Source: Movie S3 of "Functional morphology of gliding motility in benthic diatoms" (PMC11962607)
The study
The authors film five species of biofilm-forming diatoms, single-celled algae with rigid silica walls and no appendages, track individual cells, and compare their movement with the shape of the raphe, a slit in the cell wall implicated in motility.

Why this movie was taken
It is the sample recording for one species, Nitzschia ovalis (strain CCAP 1052/12), unperturbed. Cells were grown for 7 to 9 days in chambered slides until a biofilm had developed, then filmed on an inverted light microscope under white LED light at 1 frame per second for about 10 min. No fluorescent marker is described for these 2D recordings; cells appear light on a dark background. The file opens with a title card showing a still image of one cell, apparently an electron micrograph. A population view follows, with a clock in seconds (top right) and a 50 µm scale bar (bottom left). A "2.5x zoom" label appears as this view fades at 598 s; a closer view presumably accompanies it, but this is not certain from the frames supplied. Playback is accelerated 50 times.

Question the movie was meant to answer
How do individual cells of this species move over the surface, if at all, and what paths do they take?

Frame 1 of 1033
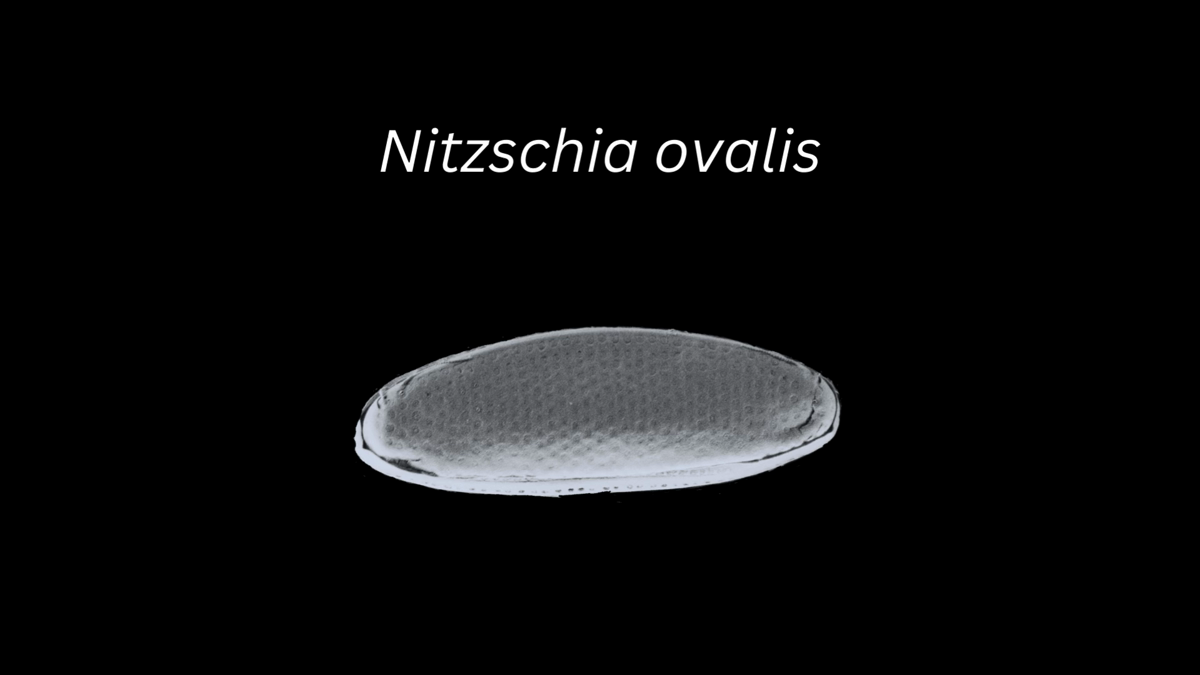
The system is a single-celled pennate diatom, *Nitzschia ovalis*, which lives in biofilms and must move without flagella or any change of shape, because a rigid silica shell encases it. The title card shows that shell: an elongated oval valve perforated by rows of fine pores, which in living diatoms allow exchange with the water, and a band along the lower side that carries a single row of small pores, probably girdle silica joining the two valves.

Gliding depends on the raphe, a slit through the valve. In other raphid diatoms, cells secrete adhesive mucilage through it, and actin bundles lying just beneath, probably with myosin motors, are thought to pull on those strands so that the cell slides the opposite way [PMC11420354]. *Nitzschia* species generally carry the raphe near the valve margin rather than along the midline [PMC4656994]; I can't identify it confidently in this view, although the slit-like line along the lower edge could be the raphe or just the valve–girdle junction. Because the slit constrains where force reaches the surface, its position and curvature could shape the cell's path, and reversing the pull would reverse travel.

The recording will test whether unperturbed biofilm cells glide, and along what paths. For now, this still documents wall architecture only; it says nothing yet about motility or physiological state.

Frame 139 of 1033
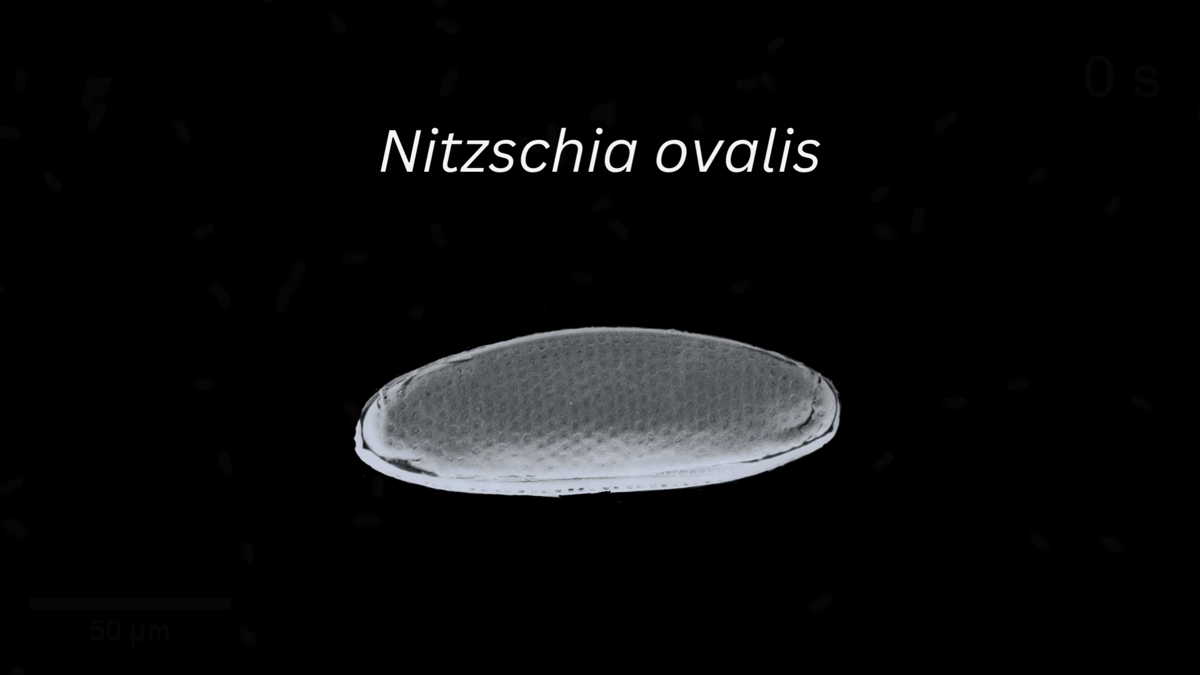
The living population is only now coming into view, fading in behind the title card at 0 s on its own clock, so no cell has yet had time to move and the question of motility stays open. The culture consists of a few dozen small oval cells, each roughly 6–8 µm long by the scale bar, lying mostly apart and pointing in many directions. After 7–9 days of growth they form a sparse layer, with no sign of a common alignment that would suggest a shared directional cue. A few touch or lie end to end; these could be recently divided sisters or chance contacts, and the faint view can't separate the two. With this much open surface, most cells should be able to glide several body lengths before meeting a neighbour.

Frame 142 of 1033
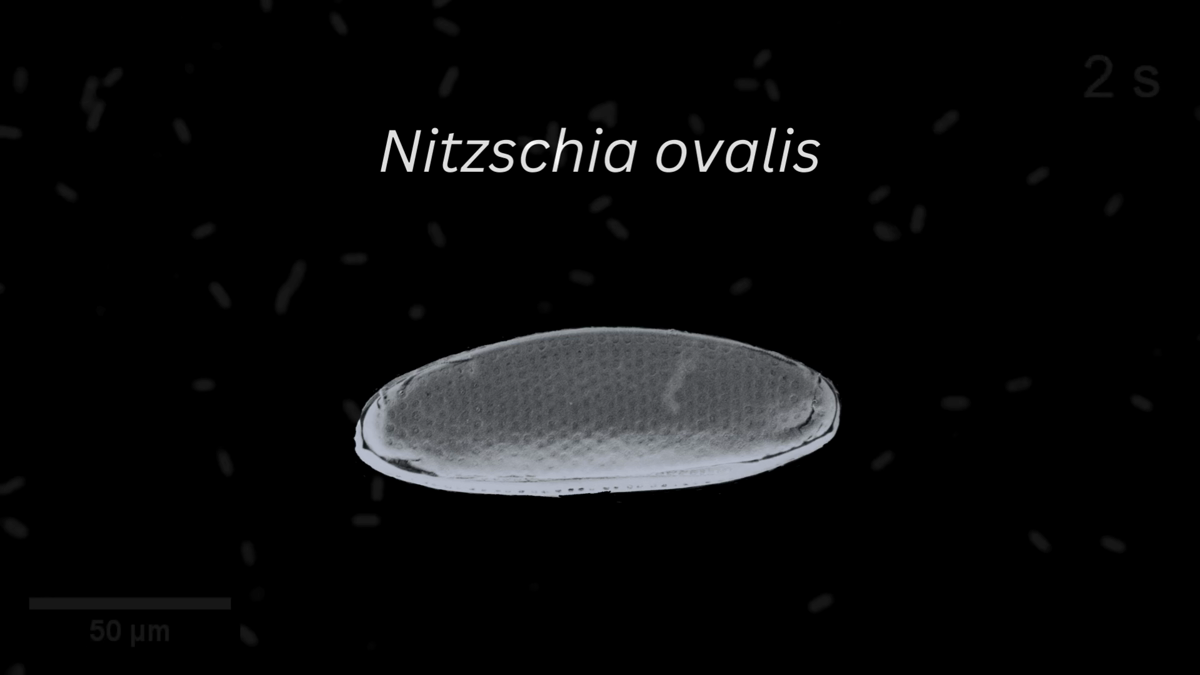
A minority of *N. ovalis* cells already appear to be gliding by 2 s, while most stay put. A cell near the left edge and one near the top centre each shift about 4–5 µm, over half a body length and roughly along their own long axes. That is probably about 2 µm/s, though the fade-in makes their starting positions uncertain.

Stage drift or flow should have carried the neighbours too, and Brownian jostling should move a cell this size well under 1 µm in 2 s. Raphe-driven traction is therefore the likelier cause, but two seconds can't reveal a path. The still cells could be paused, firmly adhered or simply inactive.

The bent body now showing through the still valve, like another to its left, is about two cell lengths long. These could be end-to-end pairs, but sisterhood remains a guess.

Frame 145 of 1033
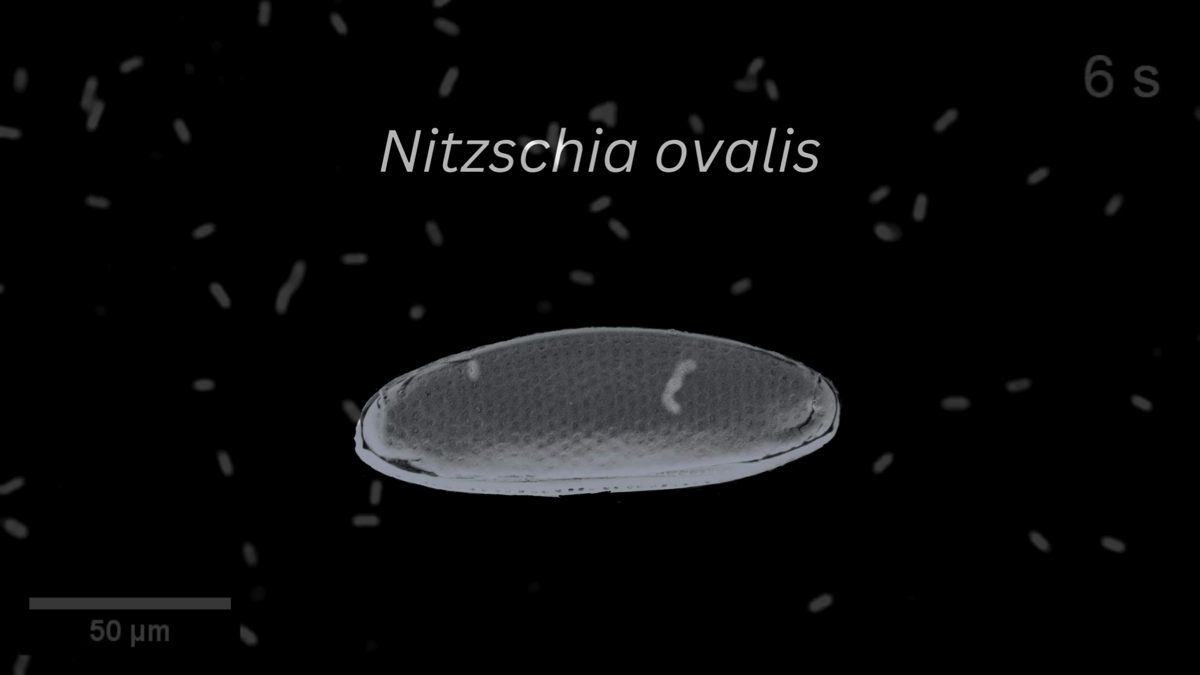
A few *N. ovalis* cells are gliding under their own power, each on its own heading, while most of the population holds still. The mover near the left edge advances about 8 µm between 2 and 6 s, covering most of that in the first two seconds and then slowing. Its long axis swings about 30° as it goes, so its path bends. A cell leaving the upper-left cluster travels about 5 µm at a steadier 1.3 µm/s and also turns slightly. These different speeds and directions argue further against drift.

Such turning could come from an off-centre raphe or from uneven adhesion along it; these frames can't separate the two. The top-centre mover advances only 2–3 µm and now touches a neighbour, so contact may be slowing it.

The two-cell-long bent body stays put. Because a rigid shell can't kink like this, it is probably several touching cells.

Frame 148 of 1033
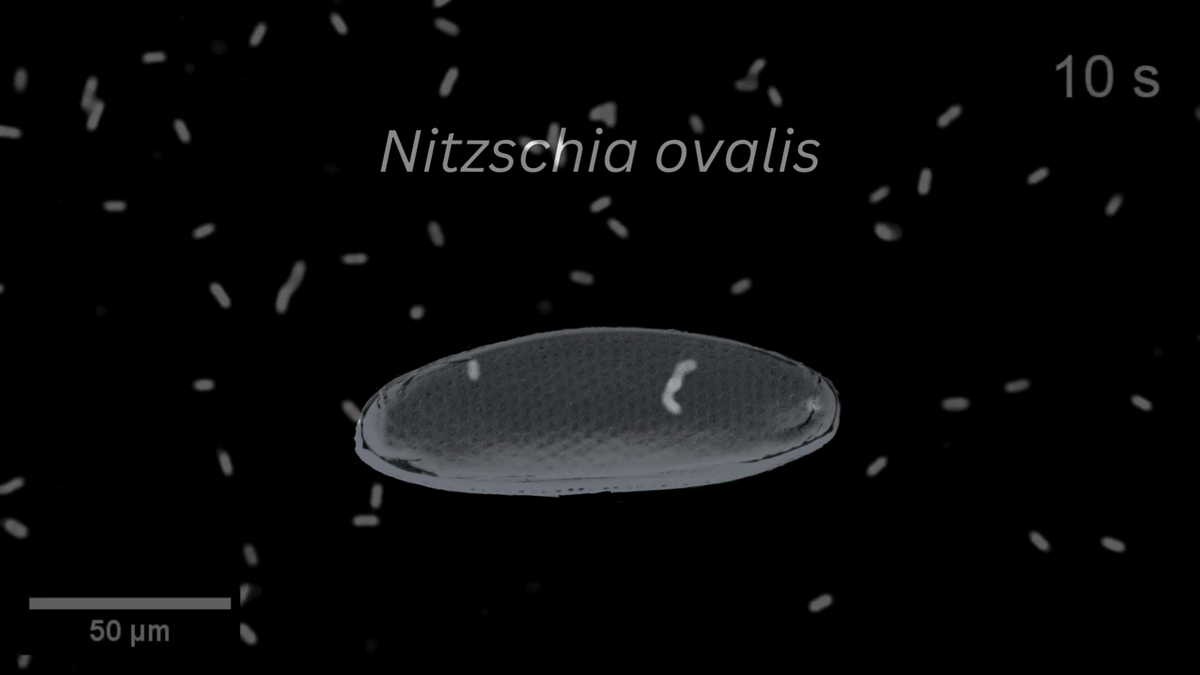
Several *N. ovalis* cells keep gliding independently, and they travel close to their own long axes. This fits force applied along a raphe that runs lengthwise. The cell leaving the upper-left cluster covers about 6 µm between 6 and 10 s, and its path curves as its axis swings roughly 20–30° toward horizontal. A cell below that cluster, probably the earlier left-side mover, continues at about 1 µm/s.

Two others also move clearly: one near the top edge advances about 5–6 µm, and one in the upper-right group about 6–7 µm in nearly the opposite direction. Their speeds of about 1.3–1.7 µm/s and opposing headings show no shared directional cue. None of these four visibly reverses.

Most neighbours remain in place, so the population mixes gliding and resting cells; adhesion or motor inactivity could explain the latter. The bent body, now clearly lobed, stays put, which strengthens the reading of several touching cells.

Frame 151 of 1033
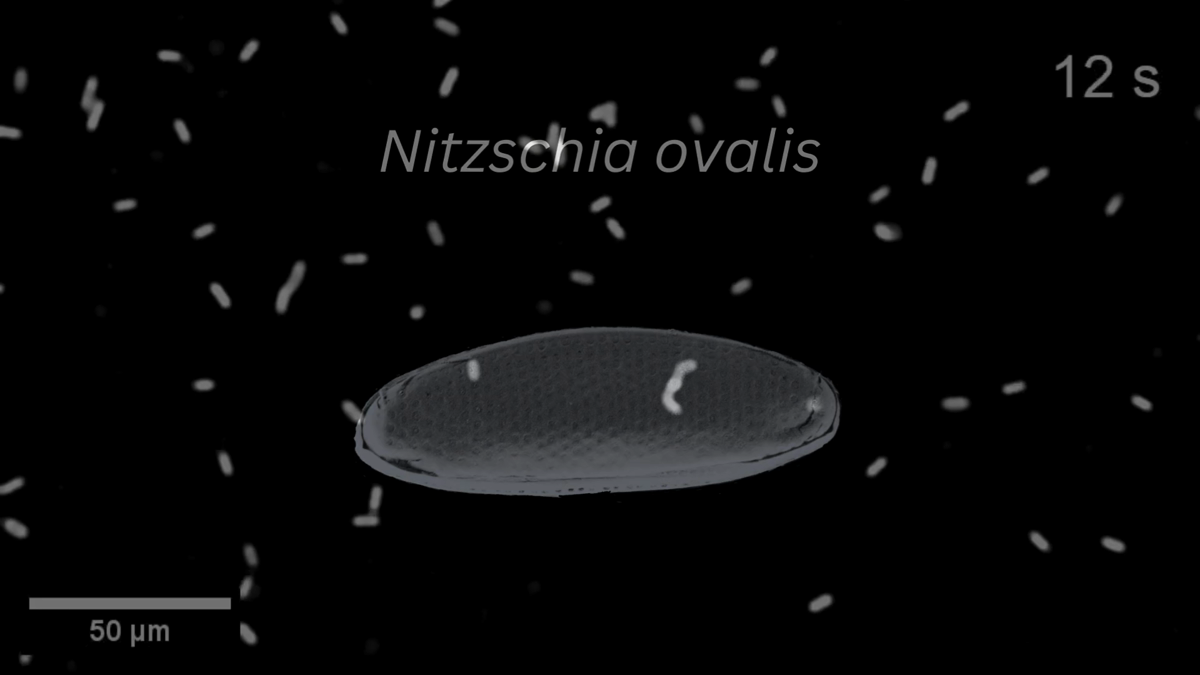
Gliding *N. ovalis* cells can turn back from a neighbour by reversing, with no need to swing their bodies round. In the upper-middle group, the cell that glided up to a resting neighbour a few seconds earlier and then stalled against it now slides about 4 µm back out along its incoming line, keeping nearly the same tilt, while the neighbour stays put. The two had therefore met by chance, and their contact was weak enough to break. Because a rigid cell can leave backwards only if its traction changes direction, the raphe motor has probably switched its pull; contact may have prompted this, or the switch may have been spontaneous.

The cell that left the upper-left cluster continues at about 2 µm/s, now nearly horizontal. Another above it travels nearly 5 µm in roughly the opposite direction, its axis tilting as it advances, so its path also curves. The slower cell below the cluster keeps moving at about 1.3 µm/s. Two on the upper right also advance about 2–3 µm along their long axes. None of these others reverses.

Most cells hold position. The lobed body keeps its shape too, so its cells are either inactive or held together more firmly than the pair that parted.

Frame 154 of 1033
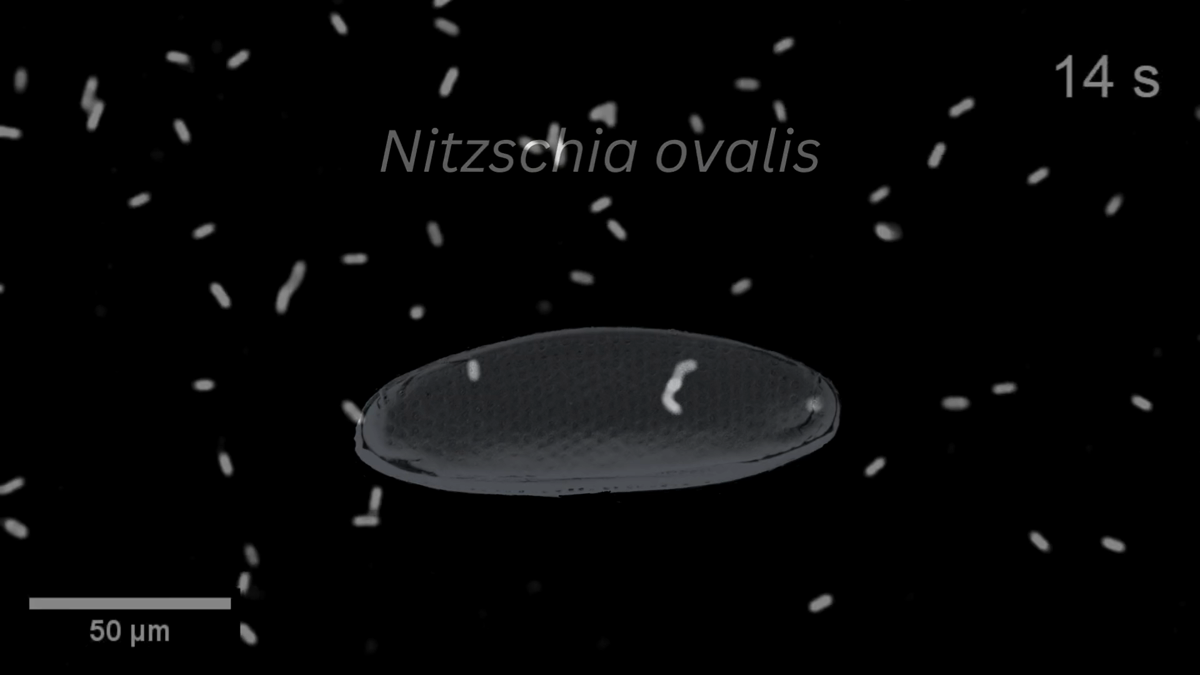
The gliding *N. ovalis* cells are holding their course without reversing, but each changes speed on its own. The cell below the upper-left cluster, earlier the slower one, speeds up to about 2 µm/s, while the cell that left that cluster drops to about 1 µm/s. Engagement of the raphe motor or grip on the surface therefore probably varies from second to second within a cell.

The cell that broke away from its partner continues about 5 µm, now in the open, and a cell in the upper-right group covers about 4 µm. Both bend clockwise as displayed by roughly 20–30°, whereas the accelerating cell bends the other way. An off-centre raphe could impose such turning, with its sense perhaps depending on which way the cell lies or pulls, but a few arcs can't test that.

A cell at the right also advances about 2 µm. The lobed body and most neighbours still hold position.

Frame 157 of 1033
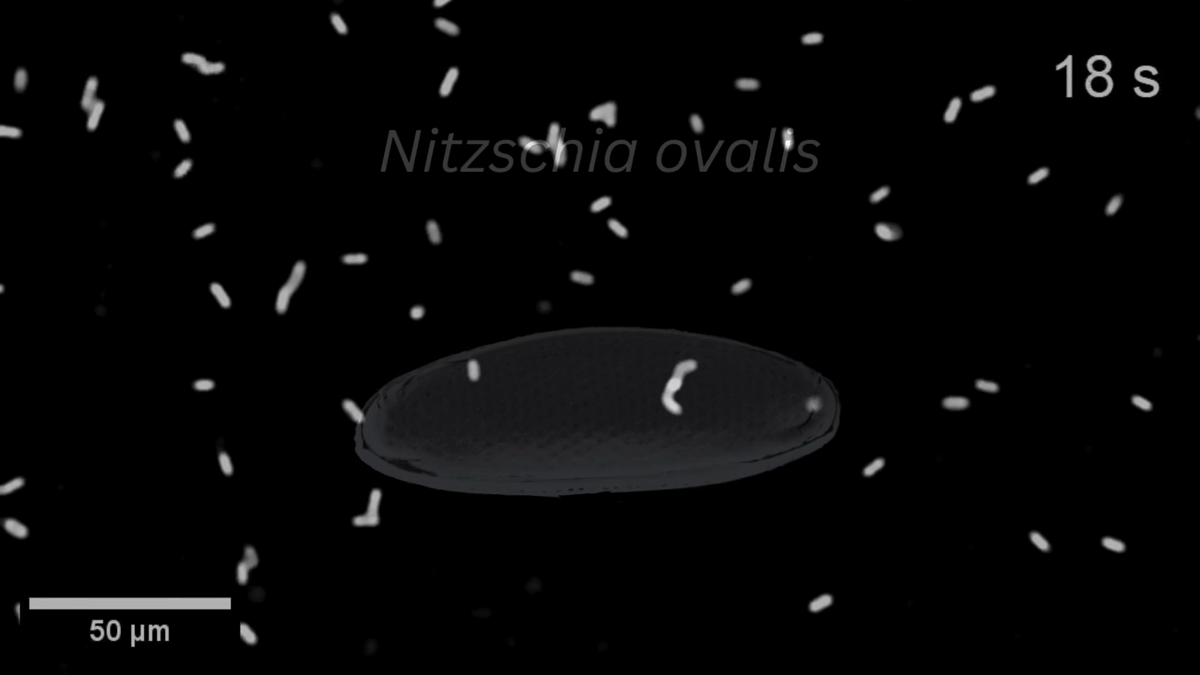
Gliding is again bringing *N. ovalis* cells into contact, so touching cells need not be recently divided sisters. The cell that left the upper-left cluster and the one coming the opposite way advance about 4 and 7 µm and meet, forming a bent two-cell body. The still lobed bodies could have arisen the same way, though their history isn't visible. Only the slower of the two eases a little as they touch; the other arrives at an undiminished 1.7 µm/s, so contact offers little resistance at first.

Other cells speed up: the one below that cluster reaches about 3.4 µm/s, its axis swinging further counterclockwise as displayed, and one in the upper-right group reaches about 3 µm/s as it closes on a slower neighbour. The cell that broke away earlier continues clockwise at about 1.9 µm/s. Each cell thus keeps its turning sense while its speed varies, as expected if raphe geometry sets the curve and motor output or adhesion sets the pace. No clear reversal appears in these seconds, and most cells remain still.

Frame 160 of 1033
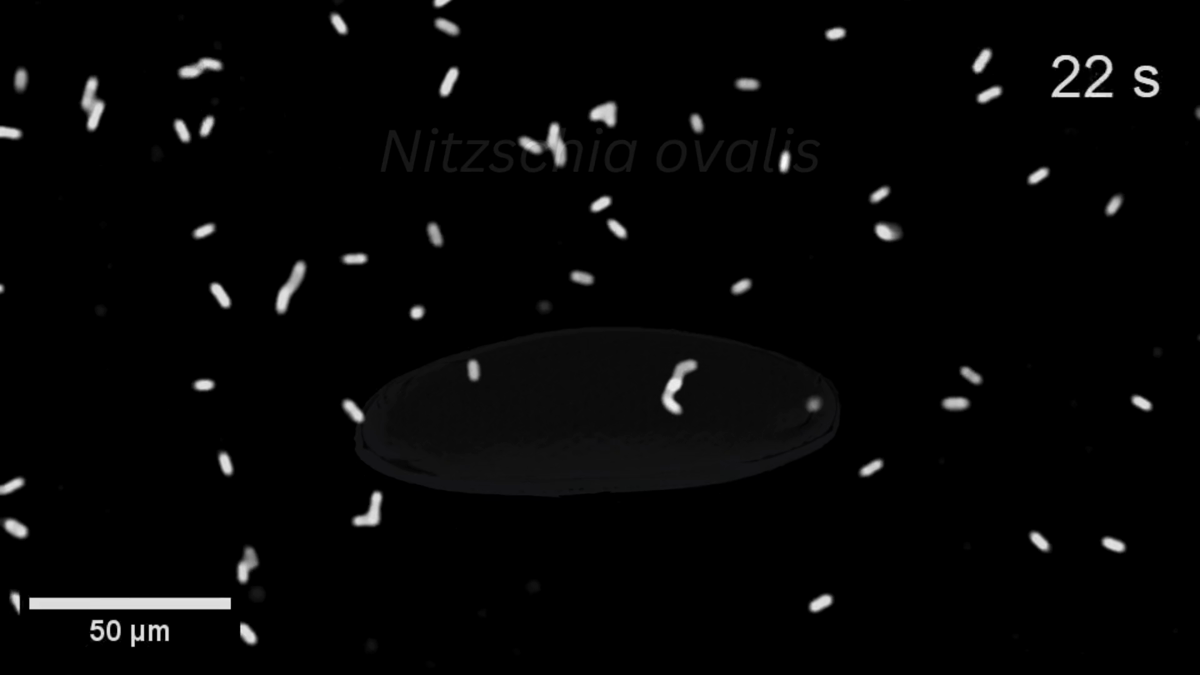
Gliding *N. ovalis* cells are getting past neighbours without stopping, so contact here is brief and raphe traction outweighs whatever stickiness holds two cells together. The two that met at the upper left press into one compact body by 20 s, then extend end to end again with the upper and lower cells exchanged. They most likely slid past each other, each moving roughly 5 µm; identical-looking cells leave a mutual recoil possible. The earlier idea that contact resists traction now looks weaker.

The cell coming up from below them brushes a resting neighbour and carries on at 2.5–3 µm/s, still curving counterclockwise. The resting cell barely shifts, so it is probably well adhered or was only lightly touched. In the upper-right group, the faster cell passes its slow neighbour and speeds up from about 3 to 4 µm/s, the fastest gliding so far.

Others in open space glide at about 1.2–1.5 µm/s. The lobed bodies and most cells remain still.

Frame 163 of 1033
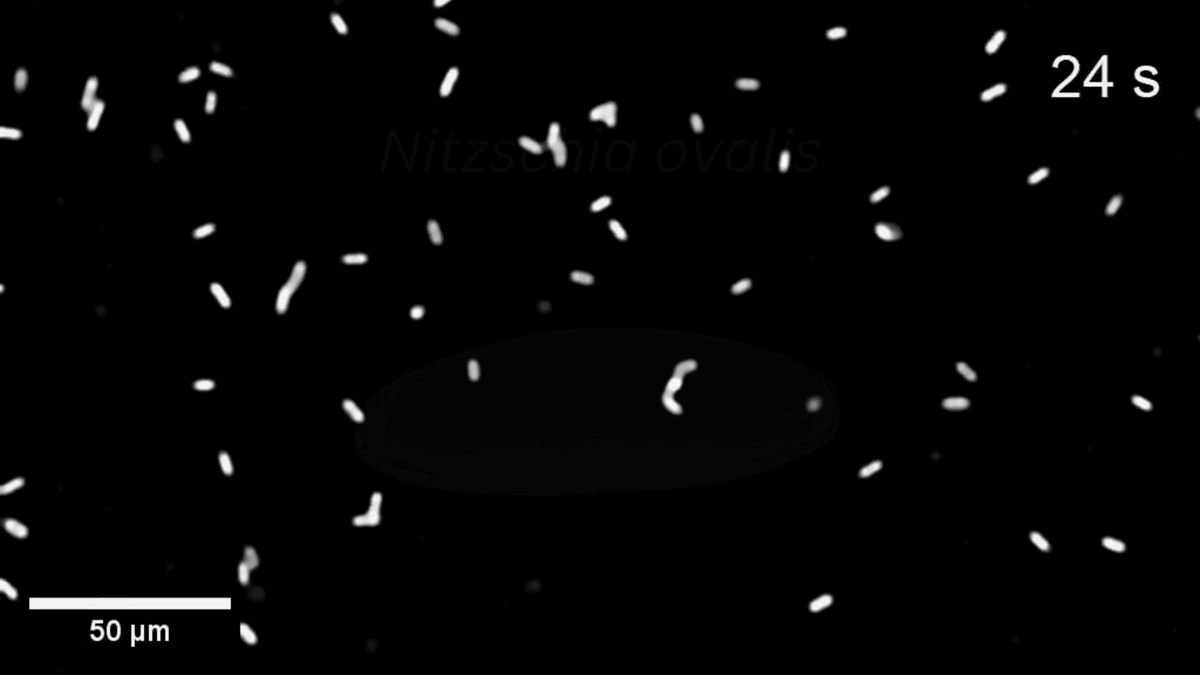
Contact between gliding *N. ovalis* cells is proving fully reversible. The two that met and exchanged positions at the upper left come apart by 24 s, leaving a cell-free gap of about 2–3 µm. Only one does most of the travelling, about 3 µm away along its axis, while the other barely advances and pivots slightly. Raphe traction on one cell therefore seems enough to break whatever mucilage held them, though separation alone still doesn't exclude a recoil.

The cell that brushed its resting neighbour glides clear of it at about 3 µm/s, swinging another 10–20° counterclockwise. That brush with a neighbour evidently neither stopped nor reversed it.

In the upper-right group, the leader eases from about 4 to 2.8 µm/s in open space, and the cell it overtook creeps at about 0.7 µm/s. With no neighbour in the leader's way, its slowing is probably intrinsic to motor output or surface grip. The lobed bodies and most single cells remain still.

